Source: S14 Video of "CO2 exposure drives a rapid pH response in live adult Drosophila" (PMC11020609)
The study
The authors expose living, intact adult female flies to a one-minute pulse of 100% CO2 and monitor intracellular pH in the ovary by confocal imaging directly through the ventral abdominal cuticle. They compare control flies with flies lacking all six Imaginal disc growth factors (Idgfs, chitinase-like proteins).

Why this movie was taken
It is one of 11 recordings of Idgf-null flies. The fly is glued to a glass-bottom dish and slightly flattened. It expresses the membrane-tethered pH sensor tpHusion ubiquitously: superecliptic pHluorin (green, brighter at higher pH) fused to FusionRed (magenta, relatively insensitive to pH). Single panel, both channels merged. The yellow outline marks the measured region, in main-body follicle cells of a mid-stage egg chamber. CO2 is switched on at 1 min and off at 2 min. One frame every 15 s, 00:00 to 10:00 min:sec. Scale bar 50 µm.

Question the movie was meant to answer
Does intracellular pH in the follicle cells, read from green relative to magenta, change over the recording, and if so when and by how much?

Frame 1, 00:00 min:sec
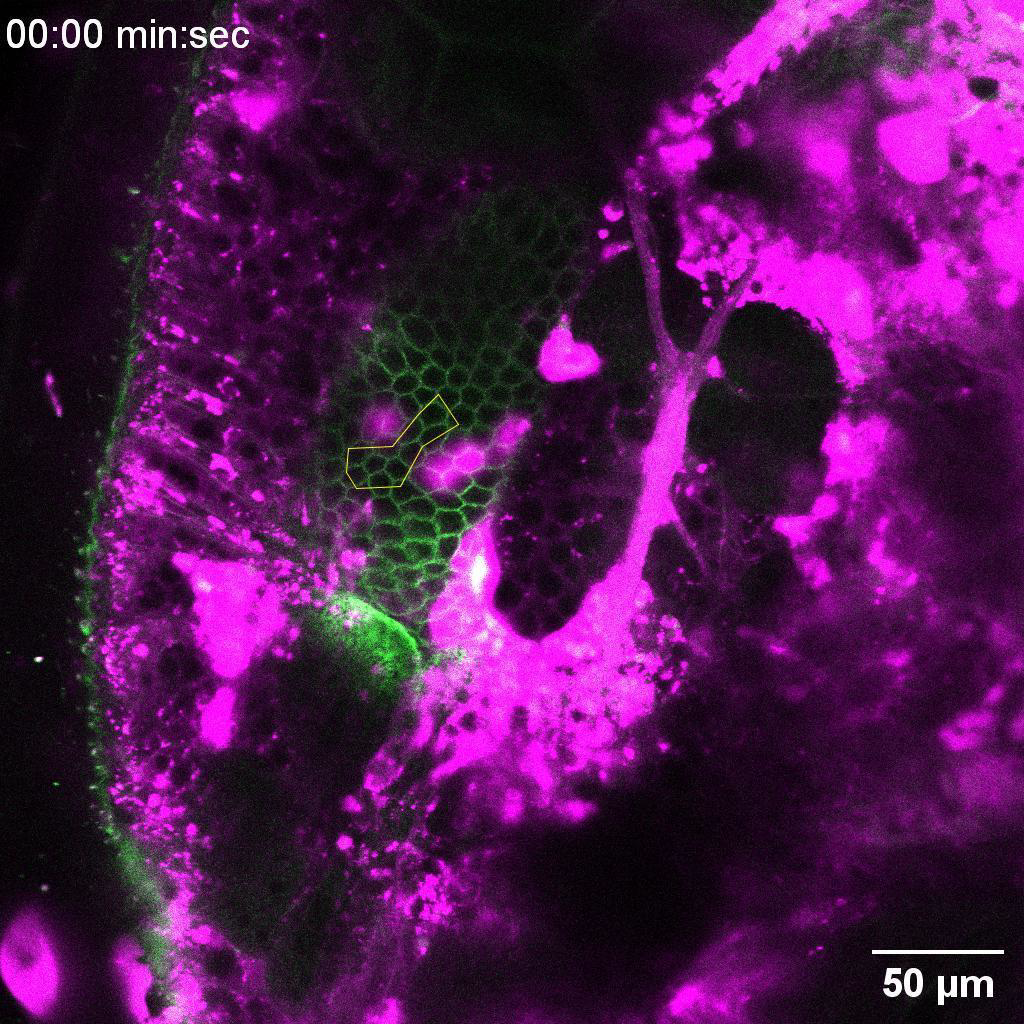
The follicle cells form a one-cell-thick epithelium around the germline of a mid-stage egg chamber. This one is seen face-on through the abdominal wall, so tpHusion on the plasma membranes draws a honeycomb of tightly packed polygonal cells. The honeycomb ends at a small, smooth rim with intense pHluorin, probably the nurse-cell half of the same chamber: main-body follicle cells cover the oocyte and abut the nurse cells at mid-stages. The branching tube beside the chamber could be a trachea or a muscle strand.

At rest, cells generally hold cytosolic pH near neutral by buffering and by exporting acid through Na+/H+ exchangers and bicarbonate transporters. CO2 crosses membranes readily and hydrates to carbonic acid, sped by carbonic anhydrase, so the pulse tests how far the cells acidify and how well they recover without the secreted Idgf proteins.

Before CO2, the epithelium is intact and pHluorin is about 1.4 times as bright as FusionRed inside the outline. That fits a resting cytosol that is not strongly acidic, although a merged image gives no absolute pH. The adjoining tissue with round dark gaps and little pHluorin is probably fat body, whose lipid droplets exclude the membrane sensor. The intense FusionRed patches, some overlying the chamber, are probably other tissues or autofluorescence, which the measured region avoids.

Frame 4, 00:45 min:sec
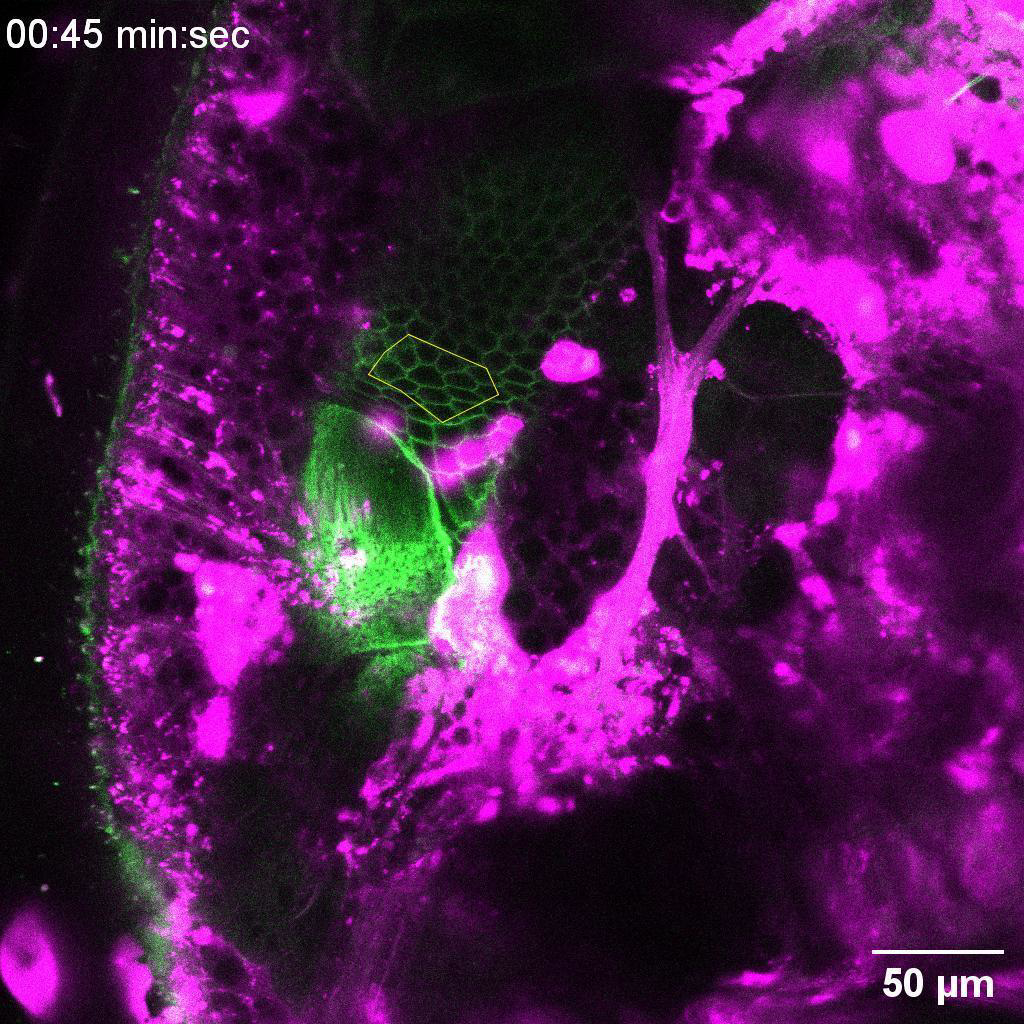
The egg chamber is shoved along its length before any CO2 arrives. Between 15 and 45 s, its pHluorin-bright nurse-cell half advances into view and takes the place of many follicle cells. The far end of the follicle sheet shifts about 30 µm the same way between 30 and 45 s, so the chamber moves largely as one body. The sheaths around ovarioles and ovary contain striated muscle that contracts spontaneously in isolated tracts (PMC1526757), which is a likely driver. Fine parallel streaks in the nurse-cell region could be sheath muscle fibres or motion during the scan.

The follicle cells nearest the nurse cells flatten along the boundary by 30 s yet keep continuous borders, so the epithelium probably deforms elastically under compression without tearing. The nurse cells' stronger pHluorin could reflect higher pH or more membrane in view.

The exposed follicle cells give no sign of acidification: pHluorin relative to FusionRed is steady at about 1.4 through 00:30. It reads higher at 00:45, when the measured region follows different cells farther from the boundary and from FusionRed-rich tissue.

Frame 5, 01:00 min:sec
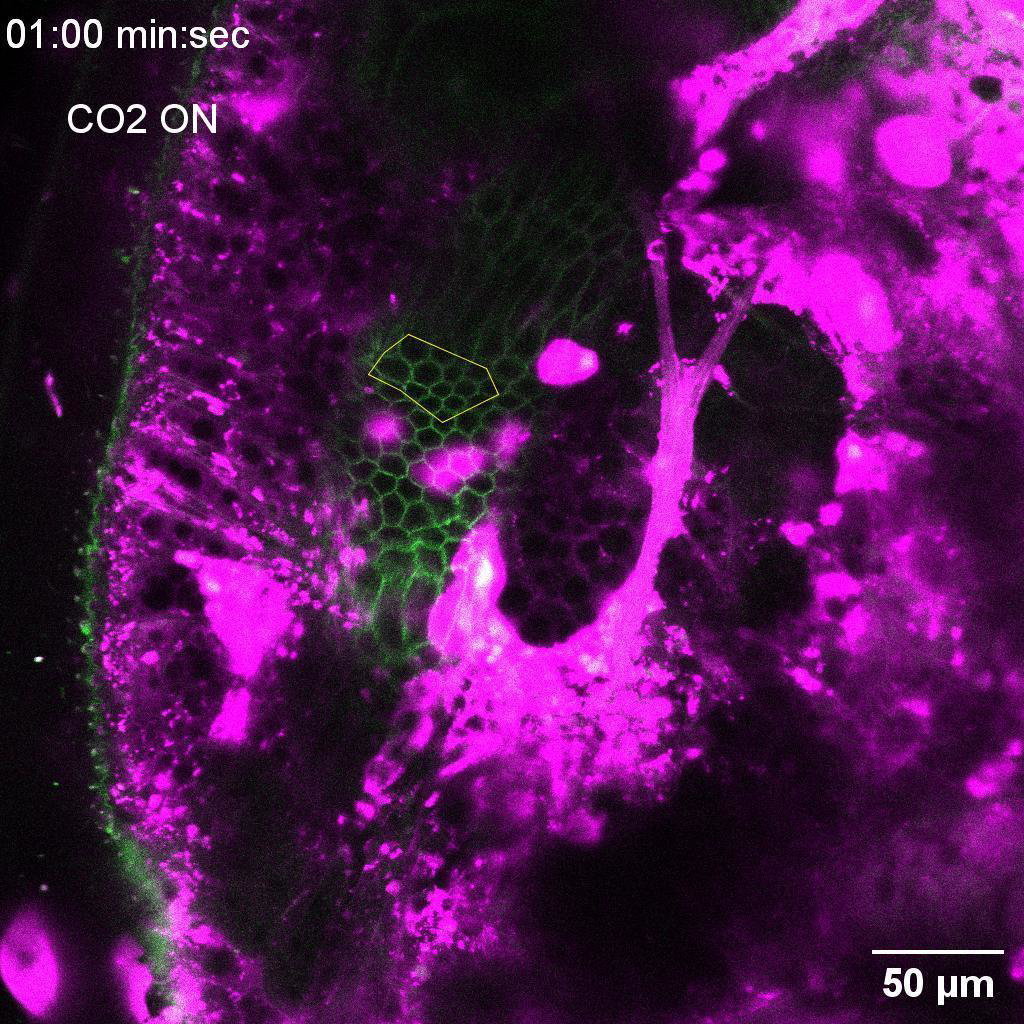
The egg chamber slides back within 15 s: its nurse-cell half withdraws and the follicle epithelium springs back. Cells that were flattened or out of view at 45 s now form a continuous honeycomb of compact polygons with no visible gaps, which supports elastic deformation without tearing. So quick an advance and retreat fits muscle contraction and relaxation, probably spontaneous since it began before the gas.

The epithelium is not yet fully at rest: cells near the former boundary and far from it look drawn out and slanted, either because the sheet is still being pulled or because it moved while being scanned.

CO2 is switched on at this frame, and the first acidification may already be under way. In the same outline, pHluorin falls by about 12% while FusionRed rises slightly, so their ratio drops from about 1.9 to 1.6, and most other parts of the sheet drop too. Defocus alone should dim both fluorophores. The fall is small, though, and the chamber has just moved, so this point is better treated as the start of the response than as a clean baseline. The vacuole-filled tissue beside the sheet shows mainly faint FusionRed, as before the gas.

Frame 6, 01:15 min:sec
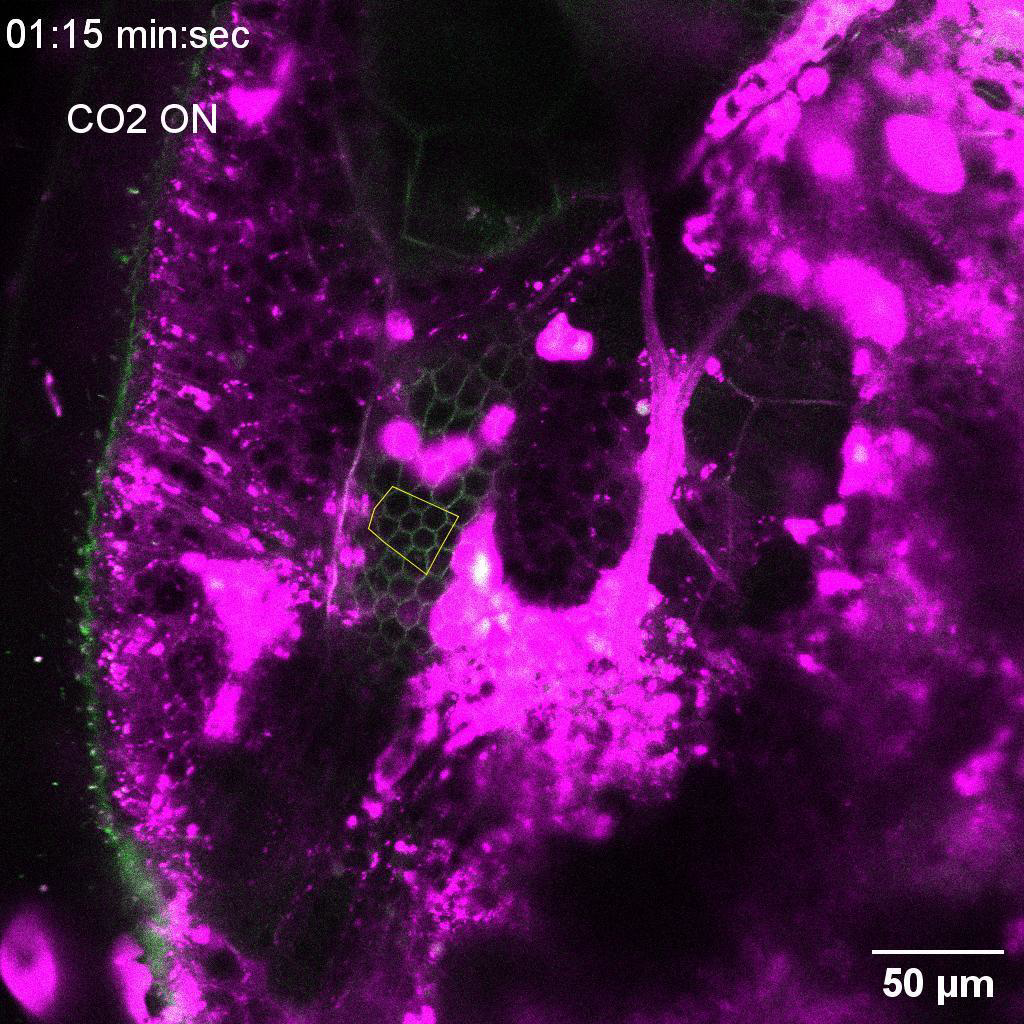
The follicle cells clearly acidify within about 15 s of the gas coming on. Their borders lose pHluorin signal relative to FusionRed, whose ratio falls from about 1.6 to 1.0, so the honeycomb now carries an even mix. Movement or defocus should dim both fluorophores, yet these borders are sharp and FusionRed is no weaker in them. The pHluorin-channel signal along the body wall stays bright, so a general loss of detection is unlikely. CO2 has probably entered the cells and hydrated, releasing protons faster than buffering and acid export can remove them. The measured region follows different cells, but the shift extends across the visible sheet.

The ovary is still moving: this chamber's nurse-cell half has slid out of view, large polygonal borders, probably nurse-cell membranes of the next chamber, come into view beyond the sheet's far end, and part of the follicle sheet is gone from view.

The branching tube's lengthwise streaks fit muscle fibres better than trachea, whose ridges run around the tube.

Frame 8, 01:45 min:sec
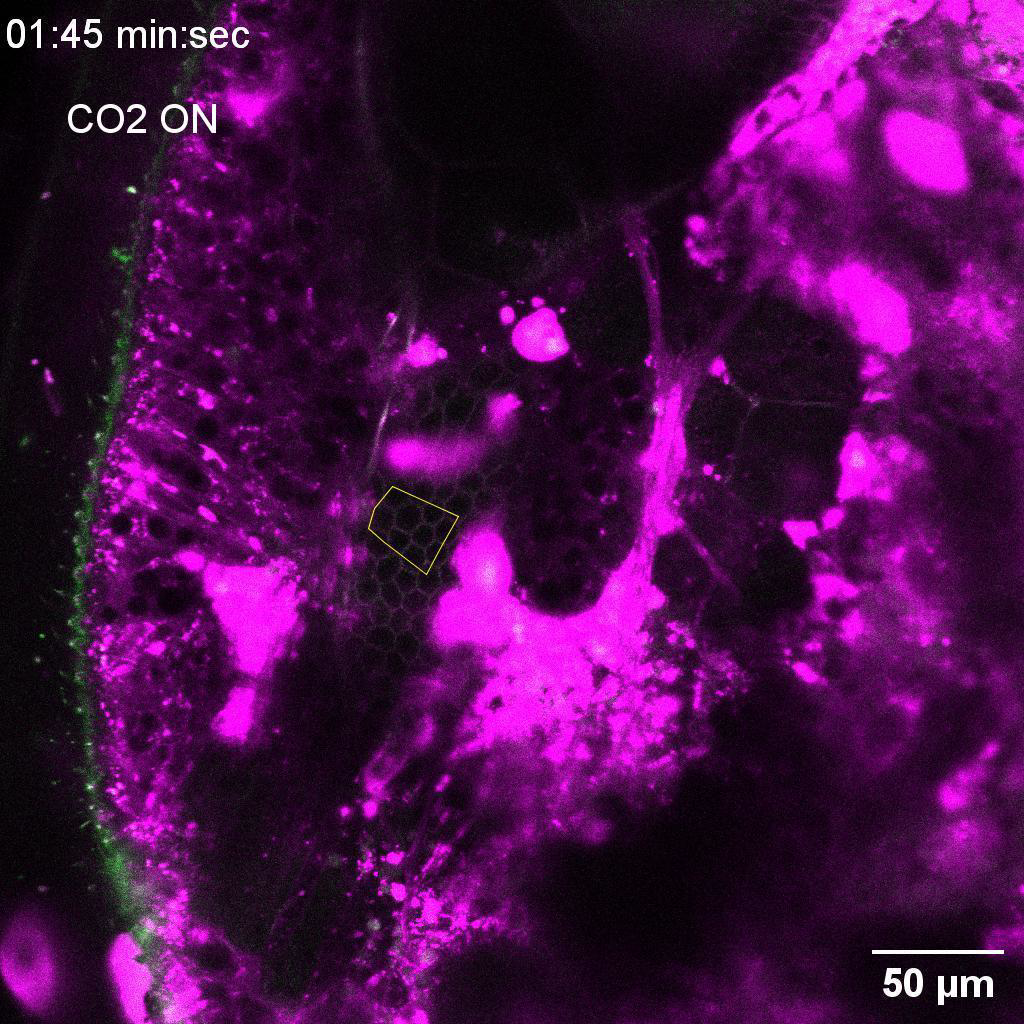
The follicle cells acidify much further, with most of the fall over by 01:30 and only a smaller loss by 01:45. The pHluorin-to-FusionRed ratio in the outline goes from about 1.0 to 0.65 and then 0.6, so the borders turn faint and lean slightly toward FusionRed, which itself dims much less. CO2 entry and hydration are probably nearing a balance with buffering, although pHluorin also becomes less responsive once it is mostly quenched, which could make the slowing look greater than it is.

The acid load is not confined to these cells: pHluorin also fades from the next chamber's nurse-cell membranes and from bright spots in the mass beside the chamber, though some focus shift contributes. The body-wall signal persists and is probably cuticle autofluorescence.

The honeycomb stays intact, so acidification does not visibly disrupt the epithelium. The ovary now only drifts, which could reflect muscle quieting: CO2 stops gut peristalsis and body movement in flies glued for imaging (PMC7004386).

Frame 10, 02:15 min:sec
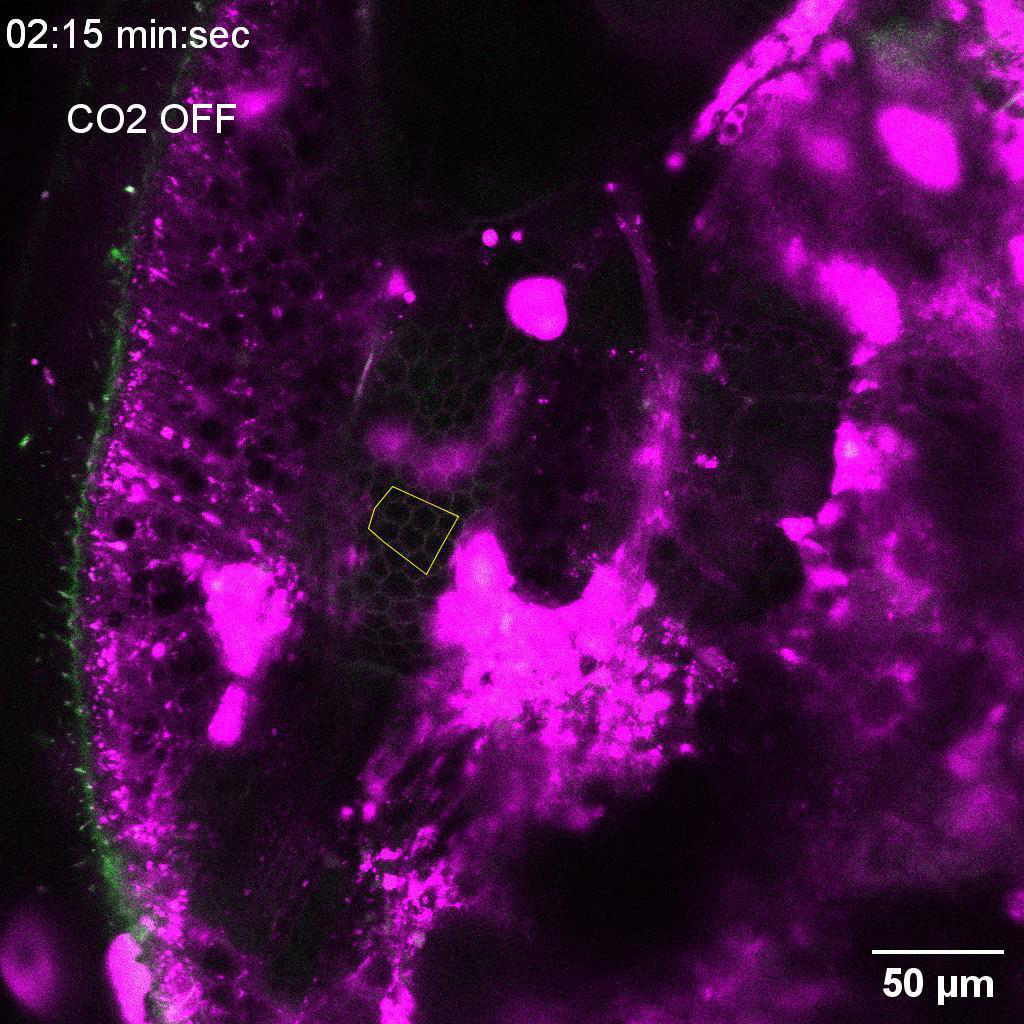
The follicle cells stay acidified until the gas goes off and probably begin to recover within the next 15 s. Their borders remain faint and nearly neutral at 02:00, close to their 01:45 level, which supports a near-balance late in the pulse. By 02:15 the honeycomb regains a slight pHluorin tint, still far below baseline. As CO2 leaves the body, bicarbonate and protons should recombine and escape as CO2, so this first rise needs no acid pump, although Na+/H+ exchange or bicarbonate transport may add to it.

The tint is weak, and the organs shift again after 02:00: the muscle-streaked tube blurs, nurse-cell borders fade, and more of the follicle sheet comes into view. Movement alone should not favour pHluorin over FusionRed, but the next frames must confirm the trend. A diffuse pHluorin patch appearing in distant tissue could be recovery there or new tissue moving in. The epithelium remains continuous.

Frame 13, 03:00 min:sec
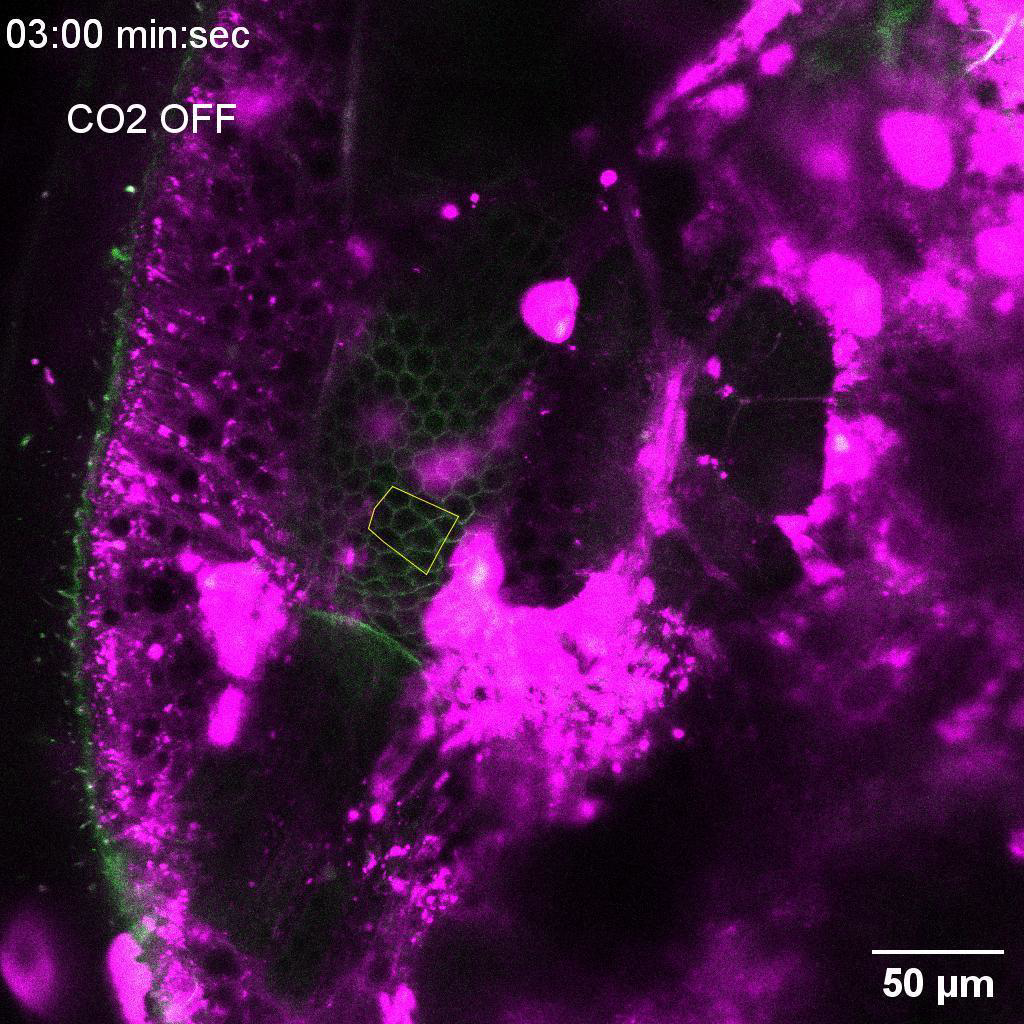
The follicle cells are now clearly recovering from the acid load. In an unmoved outline, pHluorin relative to FusionRed rises from about 0.7 at 02:15 to 1.2 at 03:00 while FusionRed changes little, so the honeycomb is again pHluorin-dominated, though still faint. This confirms the tentative recovery in my last note. Falling CO2 probably drives much of it by drawing protons and bicarbonate back into CO2, with acid export possibly adding to it. The cells can therefore reverse a large share of the acidification within a minute without Idgfs, although only control flies can show whether the rate is normal.

The chamber's nurse-cell half slides back into view by 02:30, first as a pale rim against the follicle sheet. Between 02:30 and 03:00 the rim gains pHluorin relative to FusionRed, so the nurse cells were probably acidified too and are recovering. The next chamber's nurse-cell membranes remain too faint to judge.

Follicle cells near the boundary look somewhat flattened by 03:00, but their borders remain continuous.

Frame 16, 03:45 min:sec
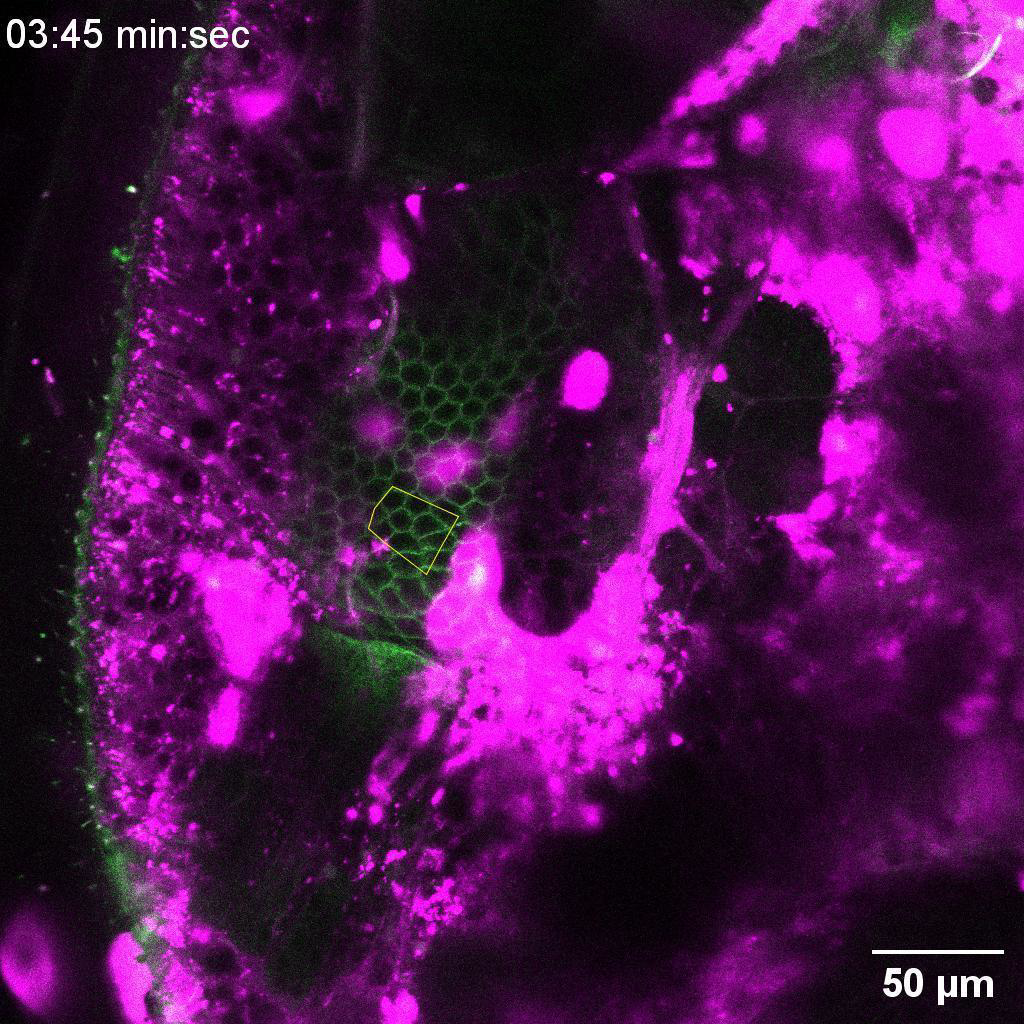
The follicle cells keep recovering from the acid load. Their pHluorin borders brighten steadily from 03:00 to 03:45 with little rise in FusionRed, taking the ratio from about 1.2 to 1.7, so cytosolic pH is probably still climbing nearly two minutes after the gas went off. The measured patch moves little now, which makes a change of cells a weaker explanation, although sharper focus may add some brightness.

By this stage, continued CO2 loss and acid export could both be raising pH. In many cells, bicarbonate gained during a CO2 load pushes pH above its resting value once CO2 leaves, so an overshoot would suggest active regulation during the pulse. The ratio is now within its pre-pulse range, so no overshoot is established here.

The nurse cells recover too: the rim facing the follicle sheet gains pHluorin relative to FusionRed, from about 1.5 to 2.1, although it hardly moves, and the next chamber's nurse-cell membranes regain a pHluorin tint by 03:30. A rounded FusionRed-rich body shifts along the chamber mostly by 03:15, so it probably lies outside the epithelium, whose honeycomb remains continuous.

